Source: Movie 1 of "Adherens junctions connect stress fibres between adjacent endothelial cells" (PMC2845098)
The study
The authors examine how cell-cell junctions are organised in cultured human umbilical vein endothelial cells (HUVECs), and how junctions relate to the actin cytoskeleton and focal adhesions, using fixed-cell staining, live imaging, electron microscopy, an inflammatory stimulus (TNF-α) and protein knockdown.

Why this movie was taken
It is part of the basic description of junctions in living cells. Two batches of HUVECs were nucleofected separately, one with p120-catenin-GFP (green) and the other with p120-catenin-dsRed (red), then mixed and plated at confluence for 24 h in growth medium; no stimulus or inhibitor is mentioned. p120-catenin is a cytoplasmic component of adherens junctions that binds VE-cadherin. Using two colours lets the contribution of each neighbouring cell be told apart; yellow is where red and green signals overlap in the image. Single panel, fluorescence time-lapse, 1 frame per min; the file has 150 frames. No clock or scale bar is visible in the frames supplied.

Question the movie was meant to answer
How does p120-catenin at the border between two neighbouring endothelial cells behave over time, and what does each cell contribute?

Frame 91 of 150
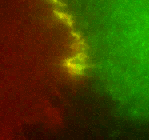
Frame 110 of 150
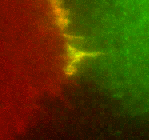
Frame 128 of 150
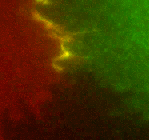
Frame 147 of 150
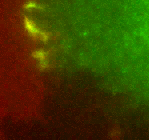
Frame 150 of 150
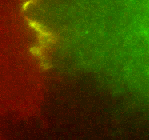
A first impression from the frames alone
Two-sided fingers point mostly into the GFP cell during the period when the border moves into the dsRed cell, as in a leader-follower pair. Seen: around frames 98-145 the thin side branches point almost only into the GFP cell (clear at 107-115, 124, 132 and 137). Those resolved well enough carry p120-dsRed as well as p120-GFP. Over roughly the same period the upper border shifts steadily into the dsRed side. Earlier, at frames 35-48, arms also reached into the dsRed cell. Established: later endothelial work describes polarised cadherin fingers made by the rear of a leading cell and engulfed by its follower. Inference: the dsRed cell may be pulling away here, leaving membrane fingers that the GFP cell surrounds. Loss of the dsRed-directed arms would then mark the onset of polarity between the cells. The background treats the two neighbours as equivalent, so a switch from two-way to one-way fingers would be new information.

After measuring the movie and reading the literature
Junction fingers point mostly into one neighbouring cell
At one border between two living blood-vessel lining cells, junction fingers reached further into the same neighbour in 45 of 48 late frames, while the border moved away from that neighbour, but this bias was already present early on, so a switch from two-way to one-way fingers is not supported.

What cannot be tested comes first: there is one movie of one border, with tags never swapped and no membrane or actin marker. Cause, pulling and engulfment are therefore open.

A dsRed-labelled and a GFP-labelled endothelial cell share a border whose lower end opens into a gap. The first reader saw side fingers pointing almost only into the GFP cell at frames 98-145, while the border moved into the dsRed cell, and read a switch from two-way fingers to leader-follower polarity.

The late bias is real. Two-channel finger pixels favour the GFP side in 48 of 48 frames, and the longest extension is on that side in 45 of 48. Sampled fingers contain dsRed at contrasts similar to green, whereas green-only puncta leak less than a tenth into red. The upper border moves about 30 pixels into the dsRed cell, mostly from about frame 108, and a landmark on the GFP cell does not follow it, so this is not stage drift.

The switch fails. GFP-side extension is already longer in 20 of 20 frames of 15-34 and in 29 of 32 of 44-75; only 35-43 is reversed, at 2 of 9. The dsRed-directed arm is a single event, at the end of an earlier spell of border movement into the dsRed cell, against the proposed rule. Frames 1-14 show no clear preference.

The link to border motion is mixed. Pixel asymmetry correlates with velocity over the whole movie and within 15-97 and 98-150, but not significantly over 1-97, and length asymmetry is not significant within 98-150. The main finger lengthens into the GFP cell mostly before the fast shift.

GFP puncta moving into the GFP cell looked like support for it being the follower. A control removed that: few near-border tracks are single-colour, inward motion is as common far from the border, and too few dsRed puncta could be tracked for comparison.

The source paper already says these structures come from both cells, that one cell's extension overlays the structure within its neighbour, and that they appear when one border retracts leaving a finger. Its Fig 1B marks fingers in both directions but ends at the equivalent of frame 60; its labels imply about 2 min per frame, not 1. Later work shows fingers running from leader into follower and engulfed by it, with junctions displacing toward the pulling cell.

Verdict: at this border, a lasting directional bias, strongest late, compatible with known asymmetric adherens junctions. Leader and follower roles are inferred, and a switch of polarity is unlikely.

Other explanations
1) Ordinary two-way remodelling as the source describes (stress-fibre tension, local retraction) with a standing bias at this border. For: bias from frame 15, weak velocity coupling over 1-97, the arm at 35-43. Against: 48 of 48 frames GFP-biased by pixels after 98, and significant pixel coupling within 15-97 and 98-150. About 0.4; it overlaps the best reading.
2) Tag or visibility effect (dsRed cytoplasm hides dsRed-side fingers; GFP versus dsRed tag). Tags never swapped, so a tag effect is not excluded. Against hiding: the dsRed side is dark in green, and the same measure finds the arm at 38-43. About 0.07.
3) Codec leak making red in the GFP side: slope 0.09, dR 1.8 for dG 19. 0.02.
4) Stage drift: landmark does not follow the border. 0.01.

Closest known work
Nearest opened: PMC13404086 (passages): asymmetric junctions extend from leader into follower cells and, by cryo-SIM/FIB-SEM, are fully engulfed by the follower; SNX9 recruited from the follower side in mosaics. Same structure as proposed here; here there is neither ultrastructure nor known cell roles.
PMC4947187 (passages): focal adherens junctions displace toward the pulling cell; pacsin2 at the trailing end from one cell only, in GFP/mCherry mosaics; p120-mCherry also imaged. Differs: no two-colour p120 seen in the passages read.
PMC8110786 (passages): leader-follower asymmetric junctions, p120 released from trailing ends, gradual turnover by internalisation. Differs: scratch and sprouting settings.
Hayer et al. 2016, PMC6159904: not in the open collection; title and citation only.
PMC5738342, PMC6119192: abstracts only; JAIL and junction-based lamellipodia, different structures.
Left as new: only that one border kept a directional bias through most of a 150-frame movie with a brief reversed arm.

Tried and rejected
Polarity switch: tested, not supported. Finger-specific shedding of GFP-only puncta as follower evidence: withdrawn; after colour filtering only 1 of 13 near-border tracks in 97-150 is single-colour, inward motion is as common far from the border, and the dsRed-cell control has no power. Codec leak: rejected. Stage drift: rejected by landmark; phase correlation was noisy and not relied on. Threshold dependence: the asymmetry is positive in every setting from frame 15 on, except 35-43. Lagged correlation: no clear lead. The lowest row band locked onto GFP cytoplasm after frame 110, so the spine tracker of a check was used.

